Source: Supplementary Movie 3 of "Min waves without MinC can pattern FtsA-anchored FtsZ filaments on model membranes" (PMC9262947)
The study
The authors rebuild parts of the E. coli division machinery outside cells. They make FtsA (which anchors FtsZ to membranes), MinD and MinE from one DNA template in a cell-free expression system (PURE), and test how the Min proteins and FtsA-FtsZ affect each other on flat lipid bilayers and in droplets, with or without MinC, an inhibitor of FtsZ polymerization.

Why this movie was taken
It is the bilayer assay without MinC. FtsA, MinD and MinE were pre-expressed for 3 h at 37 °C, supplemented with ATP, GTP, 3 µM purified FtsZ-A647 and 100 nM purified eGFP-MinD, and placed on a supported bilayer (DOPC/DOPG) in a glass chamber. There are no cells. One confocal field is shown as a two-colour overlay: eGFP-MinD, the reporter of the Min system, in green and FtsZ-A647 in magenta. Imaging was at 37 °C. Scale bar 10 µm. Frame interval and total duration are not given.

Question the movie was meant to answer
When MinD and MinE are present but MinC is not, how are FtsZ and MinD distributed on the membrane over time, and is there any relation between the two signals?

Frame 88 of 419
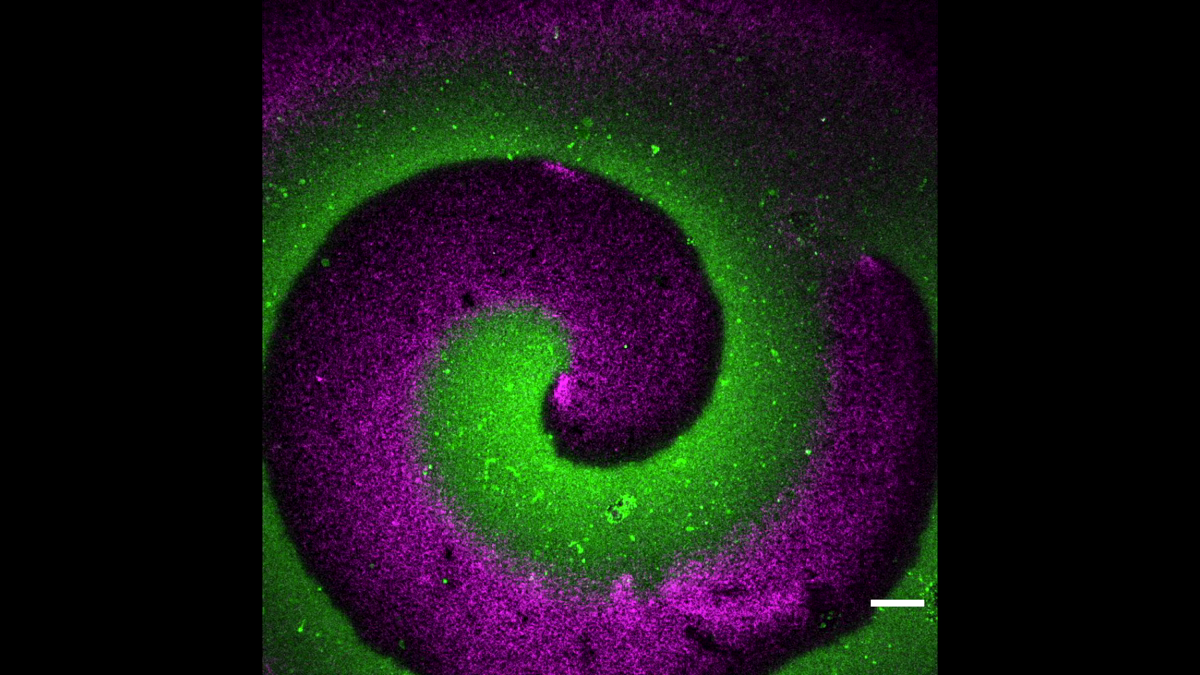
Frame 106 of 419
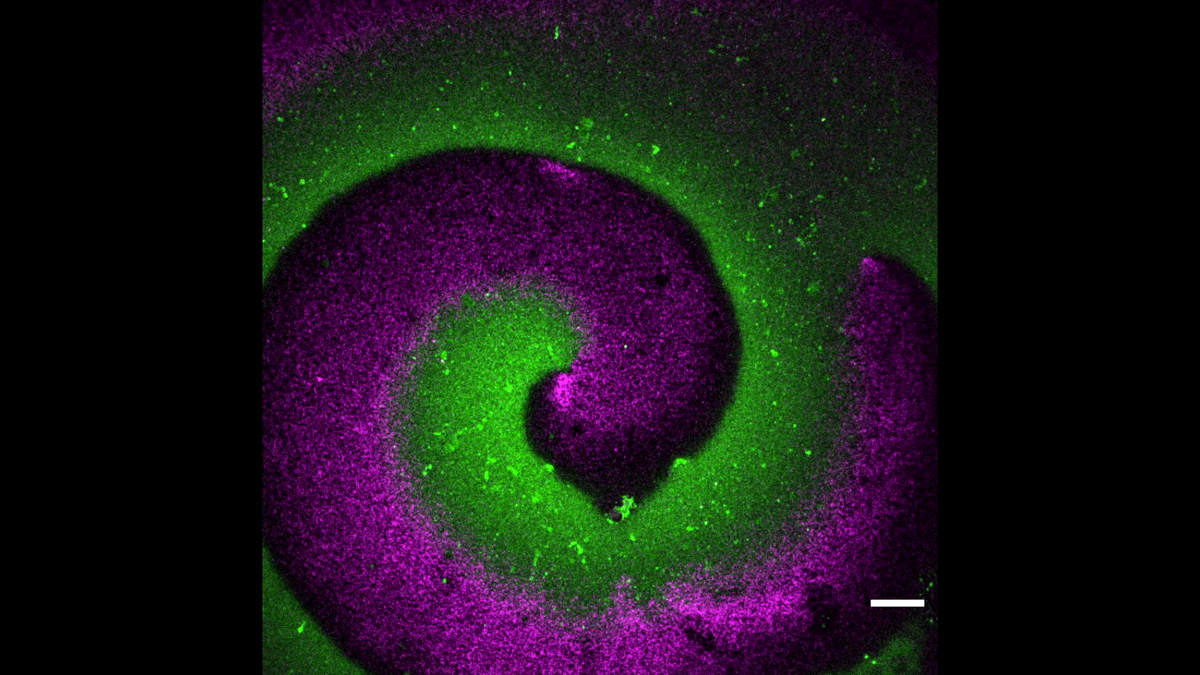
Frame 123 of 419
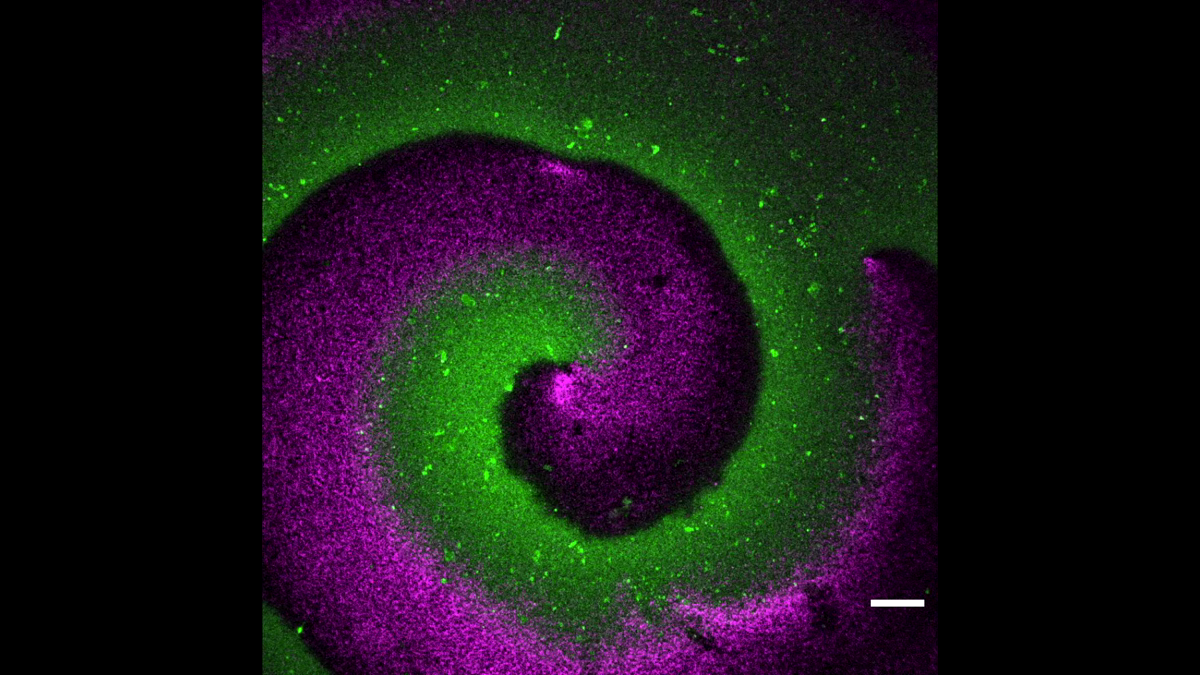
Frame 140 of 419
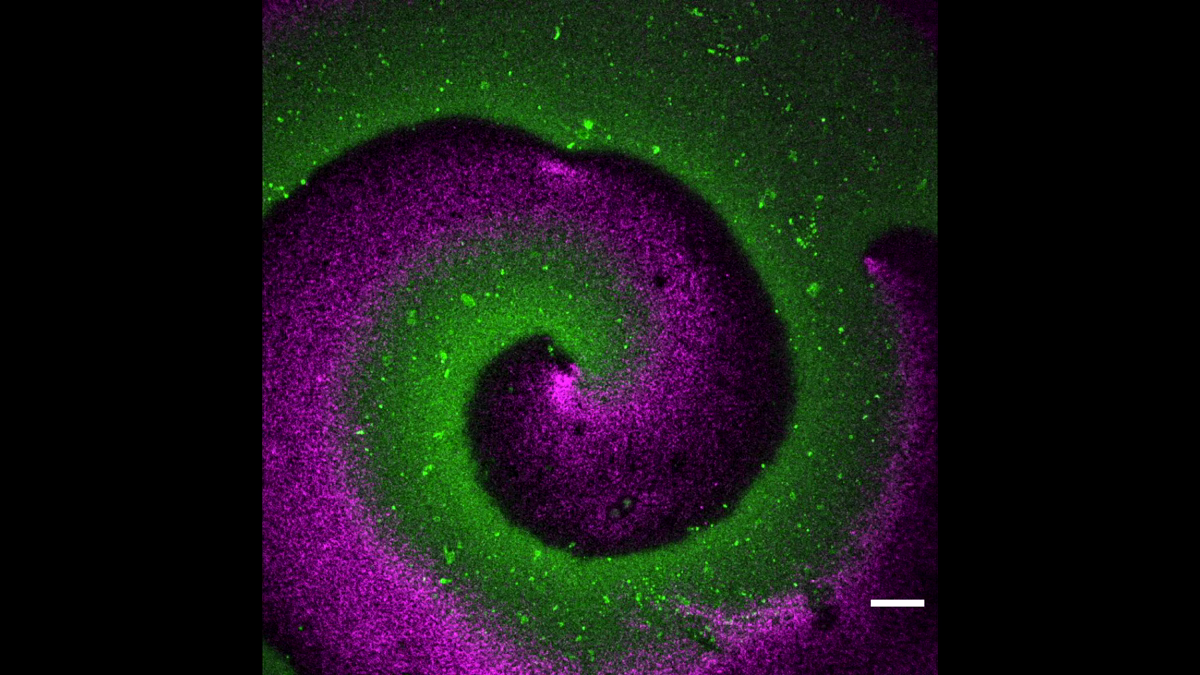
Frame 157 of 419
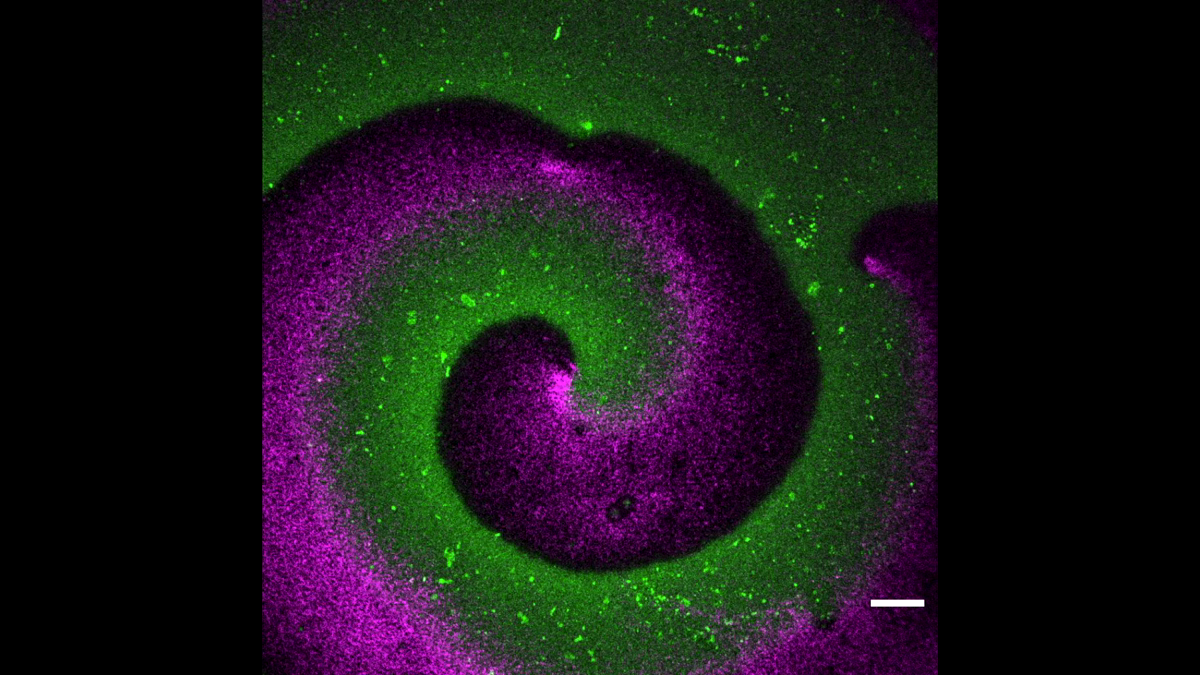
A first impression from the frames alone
Without MinC, MinD and FtsZ occupy alternating zones, with an asymmetric cycle and delayed FtsZ return. Seen: FtsZ is low where MinD is high, and the same membrane alternates between them over about 1.7 turns. FtsZ fades gradually where MinD's diffuse front overlaps it. Membrane just behind MinD's sharp rear is poor in both, and FtsZ builds up later. Established: MinC is the usual FtsZ inhibitor, and it is absent here. Inference: MinDE alone can pattern FtsA-FtsZ. The doubly poor strip shows that the signals are not simple mirror images, so FtsZ return is limited by rebinding or assembly as well as by MinD occupancy. Competition for lipid with FtsA is plausible, but transport is not excluded.

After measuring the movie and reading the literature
FtsZ refills slowly after each MinD wave
Without the inhibitor MinC, each passing MinD wave strips the division protein FtsZ from an artificial membrane; in most places FtsZ starts returning as MinD clears, but in this field it refills so slowly that it is nearly always still rising when the next wave arrives.

Untested first: this movie cannot show why FtsZ leaves or returns, because FtsA and MinE are unlabelled, and it is one compressed field with about one full cycle per site. 

MinD and MinE sweep over a membrane in waves. In cells MinC rides on MinD and blocks FtsZ assembly; here MinC is absent, yet FtsZ still alternates with MinD. The first reader saw this, a lopsided cycle, and a strip behind the wave poor in both proteins. All are in the pixels. The overlay leaks green into red, so FtsZ was read from blue. At half-maximal MinD, FtsZ is 53 when MinD arrives and 19 when it leaves. MinD rises in 44 s and drops in 10 s; FtsZ climbs in 37 s and falls in 24 s (assuming 5 s per image from Fig. 3d). 

The interpretation needs narrowing. FtsZ's return is slow rather than clearly delayed: it begins within one image of MinD clearing in 629 of 780 tiles, while 151 start 10-15 s late. It is still rising when MinD returns in 767 of 779. The strip is mainly the start of this climb. It is slightly darker than the MinD zone in 546 of 780 tiles, but by 0.87 levels of a 63-level rise; the strong rim in red is mostly leakage. Recovery takes a similar time behind slow and fast rears, so strip width mostly reflects speed times recovery time. This favours local rebinding and assembly over invasion from the edges, as inference. Transport is not excluded, especially at bright ridges where fronts stall. 

Against my first reading: the climb is not generally linear (a saturating curve fits better in 216 of 780 tiles here and 415 of 646 in Movie 4's strong clip), and MinD-free time does matter in other movies (+0.54, +0.34; -0.12 here). 

The pattern repeats with MinC in Movie 1 and without it in Movie 4's strong clip, weakly in its dim clip. Movie 2, without FtsA and with MinC, shows co-localisation. 

The source paper states the main result in its title and plots this spiral's lopsided profile in Fig. 3d; Figs. S3a and S5c show similar spirals, and its explanation is a moving steric barrier. Ramm 2018 and Godino 2019 are the precedents. What is left is timing detail, a small addition. The discriminating test is labelled FtsA with FtsZ and MinE in raw data.

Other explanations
(1) Colour leakage or display scaling makes the alternation: about 2%. Blue FtsZ runs opposite to green, Movie 2 gives +0.91, and the paper sees FtsZ waves without eGFP-MinD (Fig. 3i). Leakage does explain most of the dark rim in red. 
(2) A true lag before FtsZ can rebind: not needed in 629 of 780 tiles, but 151 of 780 start 10-15 s late. About 15% that a real lag exists in part of the field. 
(3) Lateral transport by MinD as the main cause: about 10-15%. Against: no pile-up ahead of the front (the ramp slows, median late/early slope 0.85-0.91). For: bright FtsZ ridges where fronts stall (about 180-195 from frame 294), and Ramm 2018 likened full-length FtsA to transported streptavidin, although their FtsZ-YFP-MTS structures did not move. 
(4) MinE or unlabelled MinD left behind the rear slows FtsZ: about 10-15%, untestable here. The strip is slightly darker than the MinD zone in 546 of 780 tiles, and by more in Movie 1 (3.7 of 74) and the dim clip (2.7 of 23), which is compatible with this or with residual leakage of green into blue. 
(5) Contaminating MinC: about 3%, countered by Fig. 3i. 
(6) Bleaching or drift: FtsZ recovers each cycle and field means do not fall.

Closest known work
PMC9262947 (opened; source): nearest. Same spiral, same antiphase claim, same lopsided profile in Fig. 3d. Left as new: only the timing (onset at MinD clearing, unfinished refill, time- rather than distance-set strip). 
PMC6158289, Ramm 2018 (opened, passages): MinDE alone patterns unrelated membrane proteins in antiphase; mCh-MTS explained by local attachment/detachment competition; full-length FtsA regulated; FtsZ-YFP-MTS weakly regulated and not moved laterally. Differs: no FtsA-FtsZ together, and no refill timing in the passages read. 
PMC6823393, Godino 2019 (opened, passages): dim FtsZ waves without MinC, presumed anticorrelated with MinDE, beside stable networks; competition with MinD proposed. Differs: weak waves, no timing against MinD in the passages read.

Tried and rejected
Red as the FtsZ readout: rejected, it rises with green. A general lag: back-extrapolated onset -0.1 s (IQR -2.5 to +2.6) from MinD's 10% point, but this assumes a straight ramp; the tile count leaves 151 of 780 late. Strictly linear refill: rejected as general (line 328, exponential 216, undecided 236 of 780 here; exponential 415 of 646 in Movie 4 strong). FtsZ level independent of MinD-free time: rejected as general. Strip as strongly extra-depleted: rejected, 0.87 of 63 levels, though darker in 546 of 780. Edge invasion as the main source of recovery: disfavoured, half-time changes 27 to 30 s over a 2.6-fold speed range. Pooled traces of Movie 2 and of Movie 4's spots were too coarse for timing. Cannot be run: labelled FtsA with FtsZ, imaged MinE, MinE- or ATP-free controls, raw intensities.

